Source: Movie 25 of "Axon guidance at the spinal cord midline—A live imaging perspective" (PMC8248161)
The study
The authors culture intact spinal cords dissected from chicken embryos and film individual dI1 commissural axons as they navigate the floor plate, the intermediate target at the ventral midline, and the region just beyond it.

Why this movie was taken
It is part of a test of whether the culture can be used to follow axons after a gene is perturbed. The cord was electroporated on one side in ovo at HH16 with Math1::EGFP-F; miFzd3, so that dI1 neurons express membrane-bound EGFP together with a microRNA against the Wnt receptor Fzd3. A separate movie shows a control microRNA against luciferase. Single panel, inverted grey scale: labelled axons and growth cones are dark. Spinning-disk imaging at the thoracic level; 193 frames over 48 h, which is about one every 15 min, with a clock printed in hours. The dashed line marks the floor-plate exit site; rostral is up. Arrowheads and arrows were added by the authors to point out axons. Scale bar 10 µm.

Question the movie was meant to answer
How do growth cones of Fzd3-knockdown dI1 axons behave over time at the contralateral floor-plate border, in movement, shape and direction?

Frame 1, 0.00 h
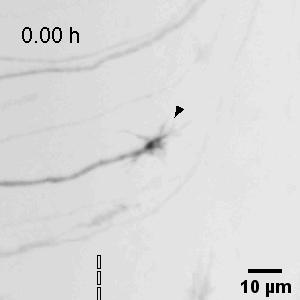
DI1 commissural neurons are born in the dorsal spinal cord and send their axons ventrally across the floor plate, which attracts them at first. Contact with floor-plate cells then changes their receptors, so that they leave on the contralateral side and turn rostrally. In earlier chick and rodent work, this turn relies on graded Wnts read through Fzd3, with Shh gradients also contributing in chick. Fzd3 signalling is thought to bias the growth cone's actin and microtubules toward one side. Here the microRNA should lower Fzd3 in the EGFP-F-labelled neurons only, leaving the surrounding tissue unperturbed and testing whether growth cones can still choose a direction.

At the start, axons run out of the floor plate across the exit line. The marked growth cone is already about 15 µm beyond it, compact, with filopodia probing in several directions, the longest forward and rostrally, and its shaft tilts slightly rostrally. It looks like a cone sampling cues, though one frame cannot show whether it is advancing or stalled. Several neighbouring axons already curve rostrally, so the turn is not abolished across this labelled population. Those axons may have passed before Fzd3 fell far enough, or retained enough receptor; knockdown in individual cells is not visible here.

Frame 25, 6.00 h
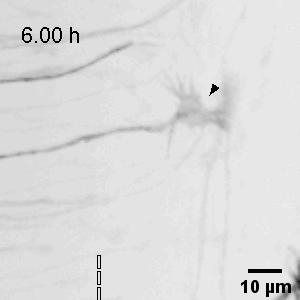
The Fzd3-knockdown growth cone is motile but does not commit to a direction. It spreads into a broad front and moves about 15 µm further from the floor plate by 2–3 h, then contracts and pulls most of that way back by 5 h. By 6 h it has re-expanded, with filopodia pointing both rostrally and caudally. Its apparent rostral gain mostly reflects the whole cord shifting, since its shaft and neighbours move by a similar amount. Protrusion and adhesion therefore work, while steering seems unresolved, perhaps because weakened Wnt input no longer stabilises one side, though a normal cone may also pause here.

Other labelled axons contrast with it. Longitudinal ones climb rostrally past it, trailing shafts caudally, and the re-expanded cone now reaches or overlaps them, perhaps using them as substrate. Another axon arrives at the exit site near 3 h as a dense club, then thins and advances with a rostral tilt. Rostral growth thus remains possible, probably with uneven knockdown.

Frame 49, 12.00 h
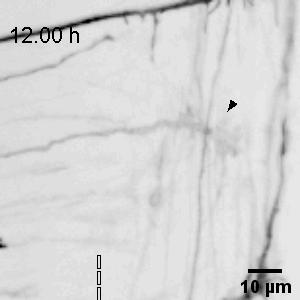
The marked growth cone still does not turn, while rostral growth around it speeds ahead. It contracts by 7 h into a narrow tip with rostral and caudal prongs, re-spreads at 10 h, and by 12 h has thinned onto a crossing longitudinal axon, with a faint fan beyond that may belong to it. Its net advance since 6 h is at most a few micrometres. A rostral-going axon passes it at about 40 µm/h around 8 h, yet the marked cone does not follow, so contact with a rostral-going axon is not enough to direct it.

Another axon, very strongly labelled, crosses the exit site after 9 h with a splayed cone, then leaves rostrolaterally by 12 h, bearing a caudal side protrusion. More axons join the longitudinal tract. If EGFP-F brightness tracks microRNA expression, which is unmeasured here, uneven knockdown alone explains these contrasts less well; differences in knockdown timing or remaining cues such as Shh are possible.

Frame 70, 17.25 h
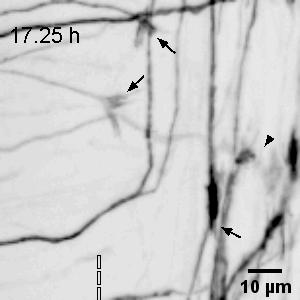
Labelled axons now choose opposite longitudinal directions. The strongly labelled axon crosses the exit line at about 25 µm/h and by 14.5 h splays with long rostral filopodia. Within an hour it turns rostrally as two parallel processes, either branches or two bundled axons. By contrast, a strongly labelled cone, marked from 16 h, travels caudally, its shaft trailing rostrally, covering nearly 60 µm by 17.25 h, about 45 µm/h. Its motor machinery thus works as fast as in rostral-going neighbours. The error is directional, as expected if reduced Fzd3 weakens Wnt reading, although its turn happened out of view and the control is needed. Two newly arrived cones extend caudal prongs but have not yet chosen.

The original cone creeps laterally and slightly caudally, still unturned and increasingly faint; by 13 h its fan reaches some 15 µm beyond the crossing longitudinal axon. Its shaft bends where other cones meet it, suggesting adhesion and pulling.

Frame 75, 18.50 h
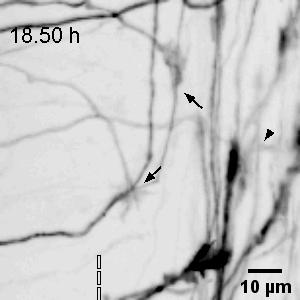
Both undecided cones now turn caudally, and this time the wrong turn happens in view. The lower one abandons its split shape just past the exit line. Its caudal side becomes a slim, fast cone covering about 25 µm in 30 min, probably because microtubules fill the prong that held while the other side collapsed. On meeting the strongly labelled axon it pulls back a few micrometres at 18 h, then re-contacts it and spreads with filopodia beyond: a pause, not a lasting collapse. The upper cone reaches laterally, then caudally along a rostrally grown process, so it may use that axon as a track without adopting its direction.

Meanwhile the earlier caudal cone leaves the view as a strongly labelled one enters and runs rostrally through the same tract, some 15 µm per frame at its fastest. Another broad cone arrives from the floor plate and splays against the tract. Opposite choices in shared terrain fit weakened or inconsistent directional reading better than a locally reversed cue, though control axons must confirm this.

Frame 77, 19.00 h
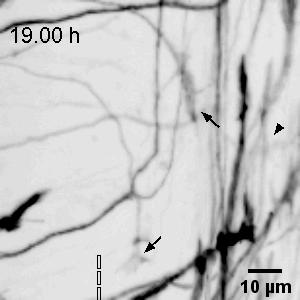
The two caudal-turning growth cones keep extending in the wrong direction. The lower one gets past the strongly labelled axon and its tip advances roughly 15-20 µm caudally in 30 min, first slim, then splayed with side prongs by 19 h. The crossing was therefore a brief pause, and steering rather than motility remains the defect, consistent with lost Fzd3 input but not proof of it. The strongly labelled axon's two processes now separate right at the crossing, one looping caudally before rising. The caudal axon probably adheres there and pulls, parting bundled strands or displacing a branch point.

The upper cone becomes streamlined, extends about 10 µm caudally and drifts off the process it had overlapped, so it does not need that axon as a continuous track.

Nearby, the strongly labelled rostral cone keeps running at about 50 µm/h. The broad cone pushes laterally through the tract and raises a rostral prong without yet turning, while another strongly labelled cone approaches from inside the floor plate.

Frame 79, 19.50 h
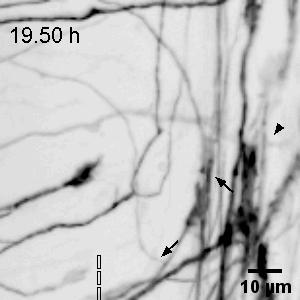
The two wrong-way axons now diverge. The upper growth cone keeps going caudally, about 10 µm per 15 min, and enters the longitudinal tract among axons growing the opposite way. The lower one stops advancing caudally: by 19.25 h it spreads sideways, and by 19.5 h its shaft bends laterally to a thin, faint tip. Its heading is therefore still revisable, as expected if directional input is weak rather than reversed.

That tip lies against a newly arrived axon whose cone turns rostrally and climbs about 15 µm. Contact may have halted or deflected it, though its lateral spread had already begun; overlap makes the tip's exact end uncertain.

The broad cone's rostral prong lengthens by 15-20 µm and thickens, perhaps as microtubules enter it, so this cone now favours the rostral side; other rostral-going cones overlap it, so the choice is not settled. The strongly labelled floor-plate cone reaches the exit line, filopodia pointing rostrolaterally. The original axon still has not visibly turned.

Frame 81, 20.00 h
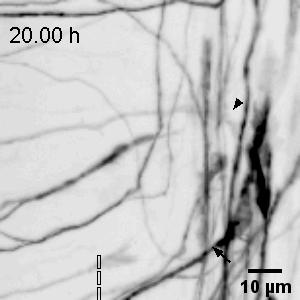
The caudal-turning upper axon holds its wrong heading: its marked front advances about 20 µm in 30 min, reaching the shaft of the axon that carries the broad cone. Two cones run the opposite way through the same tract. One is strongly labelled and moves 13-17 µm rostrally per 15 min until it overlaps the cone ahead. The other, the long cone of the newly arrived axon, is faster, its front rising some 20 µm in the last 15 min. Both directions thus support fast growth, so here again steering differs, not motility. The lower caudal axon gains no clear ground.

The strongly labelled floor-plate cone crosses the exit line. It slims as its leading filopodia reach the rostral process of an earlier axon, probably adhering there, but it has not turned. A faint cone also crosses and fans out.

The original axon may be retracting: its distal trace fades and its marked position shifts over 10 µm back toward the floor plate, though overlap hides its end. The broad cone's rostral prong gains no further length.

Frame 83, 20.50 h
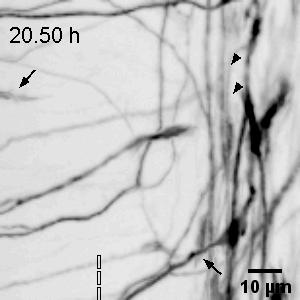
Growth cones entering the same region keep behaving differently. The strongly labelled floor-plate cone passes through its contact with the earlier axon's rostral process: its dense body moves about 15 µm laterally while its leading tip gains less than 10 µm, so cytoplasm and probably microtubules fill a path its filopodia had already found. It still has not turned. The earlier axon's two processes now form a rounded loop below the crossing, suggesting adhesion and pulling.

The two overlapping rostral cones separate. The follower advances nearly 20 µm in 30 min, and the dense mass resolves into one arm along the tract and one rostrolateral, so contact did not bundle them permanently.

The original axon's marked position shifts rostrally into the tract, by over 10 µm at the further of its two markers. It may at last be turning rostrally, but its tip cannot be separated from strongly labelled neighbours.

The broad cone condenses into a compact spindle, its fan reduced to a thin, beaded prong. Next to it, the upper caudal axon's marker moves only about 4 µm further, with its tip hidden by overlap. The faint cone advances, then contracts against crossing axons. Another faint cone is newly marked inside the floor plate.

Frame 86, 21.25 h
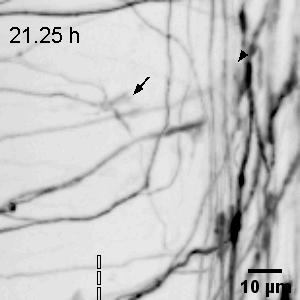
A new growth cone meets the steering choice at the exit site without settling it. The faint floor-plate cone advances almost 30 µm in 45 min, slender as it crosses. By 21.25 h it has forked just beyond the line into rostral and caudal prongs, the caudal one lying along an older thin axon, probably by adhesion. Both sides are still probing, as expected if weakened Wnt input fails to stabilise one; however, normal cones also splay and fork here, so the fork alone is not a defect.

The strongly labelled floor-plate cone nearly stalls at the edge of the longitudinal tract. Beyond the cord's drift it gains little and extends a faint caudal veil, still unturned. As its body thins, the loop in the axon it crosses opens and straightens, suggesting the pull has eased.

The upper caudal axon is still heading the wrong way: its marker moves about 8 µm further caudally by 20.75 h, then vanishes near the edge of the view. Nearby, the broad cone stays condensed while its shaft kinks, perhaps from slackening.

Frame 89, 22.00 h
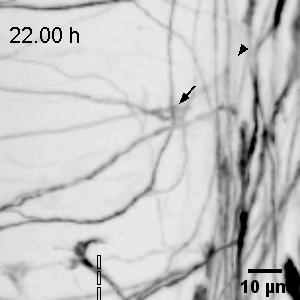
The newly crossed faint growth cone gives up its fork without choosing either side. By 21.5 h both prongs give way to a compact star of filopodia, and it advances roughly 12-15 µm laterally, reaching an earlier axon's rostral process by 22 h. It may adhere there, and it has not yet turned. The strongly labelled cone leaves its near stall: it spreads, then slims as it penetrates about 10 µm into the tract, its tip hooking slightly caudally, not yet a turn.

A different error appears at the exit line. A strongly labelled cone grows rostrally and medially, about 12 µm in 15 min, back to the floor-plate edge and just inside it, then curls outward. It may be a branch; if a crossed axon, repulsion from the floor plate looks incomplete here.

The broad cone's kinked shaft straightens, supporting slack followed by renewed tension. From the dense spindle at its end, a strongly labelled front runs some 25 µm rostrally, either this cone finally turning or an overlapping axon separating.

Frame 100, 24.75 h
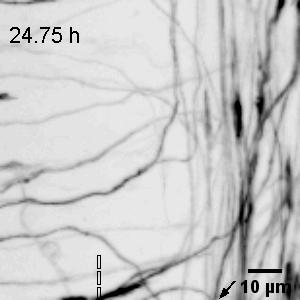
The faint growth cone that gave up its fork now makes a caudal error in view. It crosses the earlier axon by 22.5 h, slims and travels almost 60 µm caudally, leaving the view by 24.75 h. At first it overlaps that axon's looped process, a probable track, then continues beyond it.

Its run is uneven: about 17 µm from 22.5 to 23 h, almost none by 23.5 h, then about 20 µm between 23.75 and 24.25 h. The pause coincides with a rostral-going cone passing through the same path, so contact may slow it, but its heading survives. Opposite headings on shared terrain again point to unreliable steering.

The strongly labelled cone at the exit line does not stay curled outward: it grows medially well into the floor plate by 22.5 h and leaves a continuous shaft across the line. If a crossed axon, it has re-entered its intermediate target, so floor-plate repulsion failed here; Fzd3's role is uncertain.

Strongly labelled cones still run rostrally, and another thick axon reaches the exit line.

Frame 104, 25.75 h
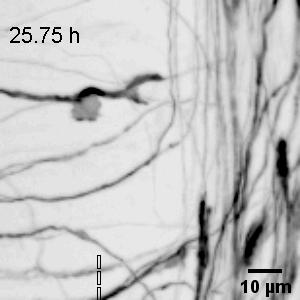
A strongly labelled growth cone leaves the floor plate fast, then forks instead of turning. It splays inside the floor plate at 25 h, streamlines and covers roughly 45 µm in the hour. By 25.75 h it carries a longer, denser rostral prong, nearly touching the first longitudinal axon, and a shorter caudal one. The rostral side may be gaining microtubules, but earlier forks here reversed, so this is not yet a choice. A faint rounded lobe about 8 µm wide sits on its shaft near the exit line. It could be veil left unconsolidated as the tip moved on, or the front of a second axon growing along the same shaft.

The thick axon below advances only about 15 µm. It tracks an earlier axon's shaft, then slows and spreads a caudal veil at the tract's edge, still unturned.

Inside the tract, strongly labelled rostral cones stream in from the caudal side, one gaining about 25 µm in 15 min. Rostral growth thus persists alongside the earlier caudal errors, and cones still hesitate on entering the tract.

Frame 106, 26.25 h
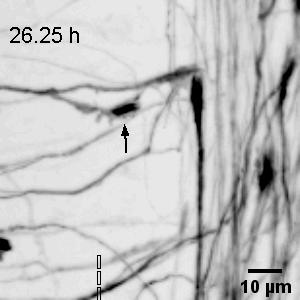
A second growth cone now parts from the axon that forked, so the rounded lobe on that shaft was probably this follower's veil. By 26.25 h the follower is a compact spindle almost 10 µm beyond the exit line, and its shaft joins the first axon's inside the floor plate. It probably used that axon as a track and then let go, though a branch would look the same.

The leading axon resolves its fork: by 26 h the caudal prong is gone and the rostral one has become a dense cone, probably as microtubules consolidate there. Yet it then advances about 8 µm mainly laterally, so losing a prong is not yet a turn.

Inside the tract, a strongly labelled cone runs about 36 µm rostrally in 30 min without a pause, dropping a side prong on the way until it nearly meets the leader's tip. The thick axon below loses its caudal veil, its tip obscured, and another cone appears inside the floor plate.

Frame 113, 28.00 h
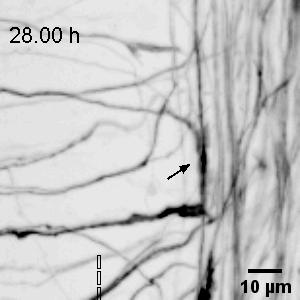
Two axons that shared a path through the floor plate now turn in opposite directions. The leader's shaft bends rostrally into the first longitudinal axon just after a strongly labelled cone passes there. It may have followed that cone, though its tip is hidden in the overlap.

The follower starts a caudal turn in view. Its spindle bursts into a star of filopodia by 26.5 h and probes both sides until 27 h. By 27.5 h a broad veil spreads caudally along the same longitudinal axon, and by 28 h this has narrowed into a dense front some 20 µm caudal of its 26.25 h position, perhaps as cytoplasm and microtubules enter it. The shared terrain makes a locally reversed cue less likely and fits unreliable reading under Fzd3 knockdown, which the control must confirm. If these are branches, one neuron chose both ways.

A strongly labelled cone crosses the exit line at about 60 µm/h, then slows at that longitudinal axon. It briefly extends a long rostral filopodium but has not turned.

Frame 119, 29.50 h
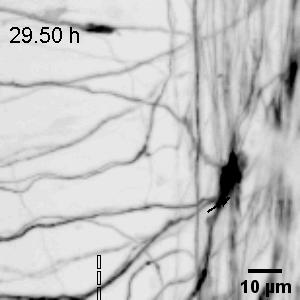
The follower's caudal turn loosens. Its dense front thins by 28.25 h, spreads as a faint veil and leaves the longitudinal axon laterally. By 29 h its shaft bends about 10 µm into the tract and ends in a dense cluster of overlapping cones, hiding its tip. The dense front was probably not a stabilised, microtubule-filled turn, so its direction is open again.

The strongly labelled cone from the floor plate passes the longitudinal axon, pushes about 10 µm laterally by 28.5 h, then appears to bend rostrally on reaching the tract. A large rostral-going cone beside it idles until 29 h, then its body jumps roughly 15 µm in 15 min into the same cluster. Adhesion or tracking there is plausible, but overlap alone cannot show it.

Farther lateral, a rostral cone covers about 50 µm in 45 min, so motility remains high. Another cone splays inside the floor plate, then condenses at the exit line along an earlier axon, probably its track.

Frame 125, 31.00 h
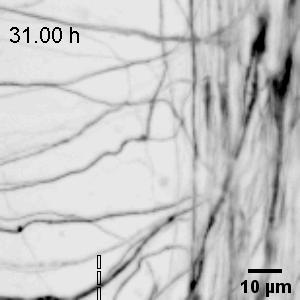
The dense cluster breaks up as its growth cones take opposite directions. A marked faint cone emerges from its caudal edge and moves about 20 µm caudally between 29.75 and 30.5 h before its marker vanishes near the edge of the view. It is probably the follower, though its path through the overlap is hidden. If so, its final choice is caudal after all, reached through an abandoned front and a lateral detour.

The strongly labelled cones leave rostrally. The leading one advances about 35 µm by 30.75 h, briefly forking at 30.5 h before slimming, while another dense swelling trails it. Contact thus neither bound these cones together nor imposed a shared heading, as expected if steering is unreliable under Fzd3 knockdown.

The cone at the exit line moves about 25 µm by 30.25 h, dwells at the first longitudinal axon, then fans into the tract along an older rostrolateral process, probably by adhesion. It has not clearly turned.

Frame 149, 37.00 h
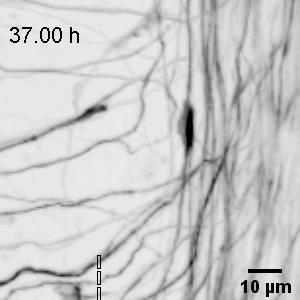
Labelled growth cones now use the tract mainly as a rostral route. Every strongly labelled cone that can be followed here runs rostrally: several between 31 and 34 h, one at 34.75-36 h, and a dense spindle that enters near the tract's medial edge at 36.25 h and covers over 45 µm by 37 h along the first longitudinal axon, about 60 µm/h. No clear caudal run appears, so late cones may be guided by axons already there or by remaining cues. The axon that had fanned into the tract joins the older rostrolateral process and stays beside it, probably by stable adhesion; its tip and heading are hidden.

A faint cone turns too early instead. It climbs about 45 µm rostrally inside the floor plate from 34.25 to 36.25 h, its shaft trailing caudally, then bends laterally and crosses the exit line by 36.75 h, still moving rostrally. Lost Fzd3 does not readily explain this: in rodents, premature rostral turning follows excess surface Fzd3 (PMC5779225), and a luciferase-control axon does the same.

The zigzag shaft of an earlier axon straightens between 31 and 31.5 h, suggesting renewed tension. A dense club reaches the exit line along an older axon by 37 h.

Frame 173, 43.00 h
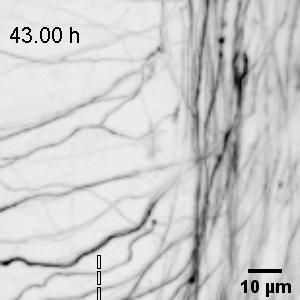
The longitudinal tract carries a wave of strongly labelled growth cones, all heading rostrally. Two cones appear just beyond the exit line at 38 h: one goes rostrolaterally into the tract, the other turns rostrally and runs to the rostral edge by 39.75 h at about 40 µm/h. A larger group enters caudally at 39 h, crowds, and creeps only about 25 µm in some 75 min; one cone throws out a caudolateral hook at 39.5 h that is gone by 40.5 h. From 41 h the group frees itself, speeds up to 45-50 µm/h and leaves rostrally by 42.25 h, except for one lateral spindle that idles. Crowding thus slows these cones without reversing them; fasciculation with existing axons or remaining cues may hold them rostral.

The club at the exit line advances about 10 µm by 39 h, then spreads into a faint veil and is lost among older axons. A faint cone crosses the line near 42.25 h and by 43 h stretches along the rostrocaudal axis, unturned.

The thick axon that reached the exit line near 25 h becomes wavy, its strongly labelled part tapering short of the tract. A neighbour shows a small bulb near its end. Both suggest slackening, or retraction if faint continuations do not persist.

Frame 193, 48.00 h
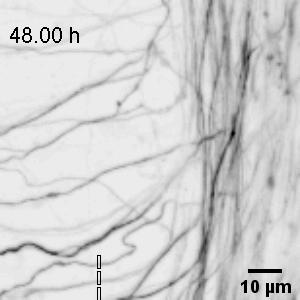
The late growth cones still move fast, and the only heading readable in the tract is rostral. A dense cone enters the tract caudally at 44.25 h, its shaft trailing caudally, and runs about 70 µm rostrally by 45.75 h, about 45 µm/h. A faint cone leaves the floor plate at about 50 µm/h, then hesitates short of the tract: it points a slim caudal prong at 45 h, forks to both sides at 45.25 h, and withdraws both into a laterally directed fan by 45.75 h. It is lost by 46.25 h, its choice unseen.

The thick axon is strongly labelled up to the tract by 45.5 h, a swelling travels along it, and its outer part fades again by 48 h. A persistent thin shaft, or a follower tracking it, therefore fits better than retraction. Its bulb-bearing neighbour also extends beyond the bulb, while its shaft folds, probably from slackening.

Overall, Fzd3-knockdown cones remained motile and exploratory but made rostral, caudal and unresolved choices. In the luciferase-control movie, marked cones also splay and fork here but turn rostrally within about 2 h. Unreliable steering therefore goes with the knockdown, though two movies cannot give error rates.

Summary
DI1 commissural axons cross the floor plate, exit contralaterally and, in earlier work, turn rostrally using Wnt-Fzd3 signalling, with Shh contributing in chick (PMC10617602). Here, neurons carrying the Fzd3 microRNA kept building motile, exploratory growth cones, but those cones chose directions inconsistently. The first marked cone spread, retracted and re-spread from 0 to 12 h without turning; its end was lost in overlap from about 20 h, when its marker shifted rostrally. Other axons turned rostrally throughout, for example at 15.5 h. Caudal growth appeared from 16 h: one cone ran nearly 60 µm caudally by 17.25 h, two more turned caudally in view by 18.5 h, though one lost that heading by 19.5 h, and another ran almost 60 µm caudally by 24.75 h. Two axons sharing a floor-plate path diverged at 28 h; the follower's first caudal front failed, but it probably left caudally by 30.5 h. From 31 to 45.75 h, every readable heading in the tract was rostral. Rostral and caudal cones reached similar speeds, about 45-60 µm/h, so steering varied more than motility.

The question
Largely answered for individual cones. At the exit border, Fzd3-knockdown cones alternate between compact, splayed, forked and slim shapes, pause, then grow rostrally, caudally or not clearly either way. Prongs and even dense fronts can be abandoned. The 0-12 h frames show prolonged indecision, 16-19 h and 22-24.75 h caudal errors, 19.5 h a revised heading, and 28-30.5 h opposite choices on shared terrain. Shape alone is not the defect: in the luciferase-control movie, cones also splay and fork at the exit, yet the marked ones turn rostrally within about 2 h of crossing. What differs is the outcome, caudal or delayed choices, and a second Fzd3-knockdown movie also shows caudal turns, several along a shared route. This supports a role for Fzd3, but knockdown per cell is unseen, error rates were not counted, and dense overlap hides many late tips.

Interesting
1. A strongly labelled cone grew rostromedially to the exit line at 22 h and re-entered the floor plate by 22.5 h. Slits are thought to stop crossed axons from turning back (PMC7775108), so repulsion may have failed. I am confident of the path, but not that this was a crossed axon or that Fzd3 mattered. Sparse labelling of origins, control counts and Robo or Slit perturbation could test this.

2. Readable headings were all rostral after 31 h, following earlier caudal errors. The accumulated tract or recovering Fzd3 may guide late axons. The headings are clear, the cause is not, and only followable cones count. Fzd3 staining over time and removing early axons would separate these ideas.

3. A faint cone climbed inside the floor plate from 34.25 h and left it only by 36.75 h. Rostral turning before exit follows excess surface Fzd3 in rodents (PMC5779225), and a control axon here does the same, so this is probably not a knockdown effect. Counting such axons in both conditions would test it.

4. Axon shafts looped, kinked and straightened long after their cones had passed, near contacts at 19-21.25 h and again at 31-48 h. Adhesion and changing tension probably reshape paths. The shape changes are clear, the forces are inferred, and culture drift may contribute. Laser cutting, followed by measuring recoil, and blocking adhesion molecules could test this.

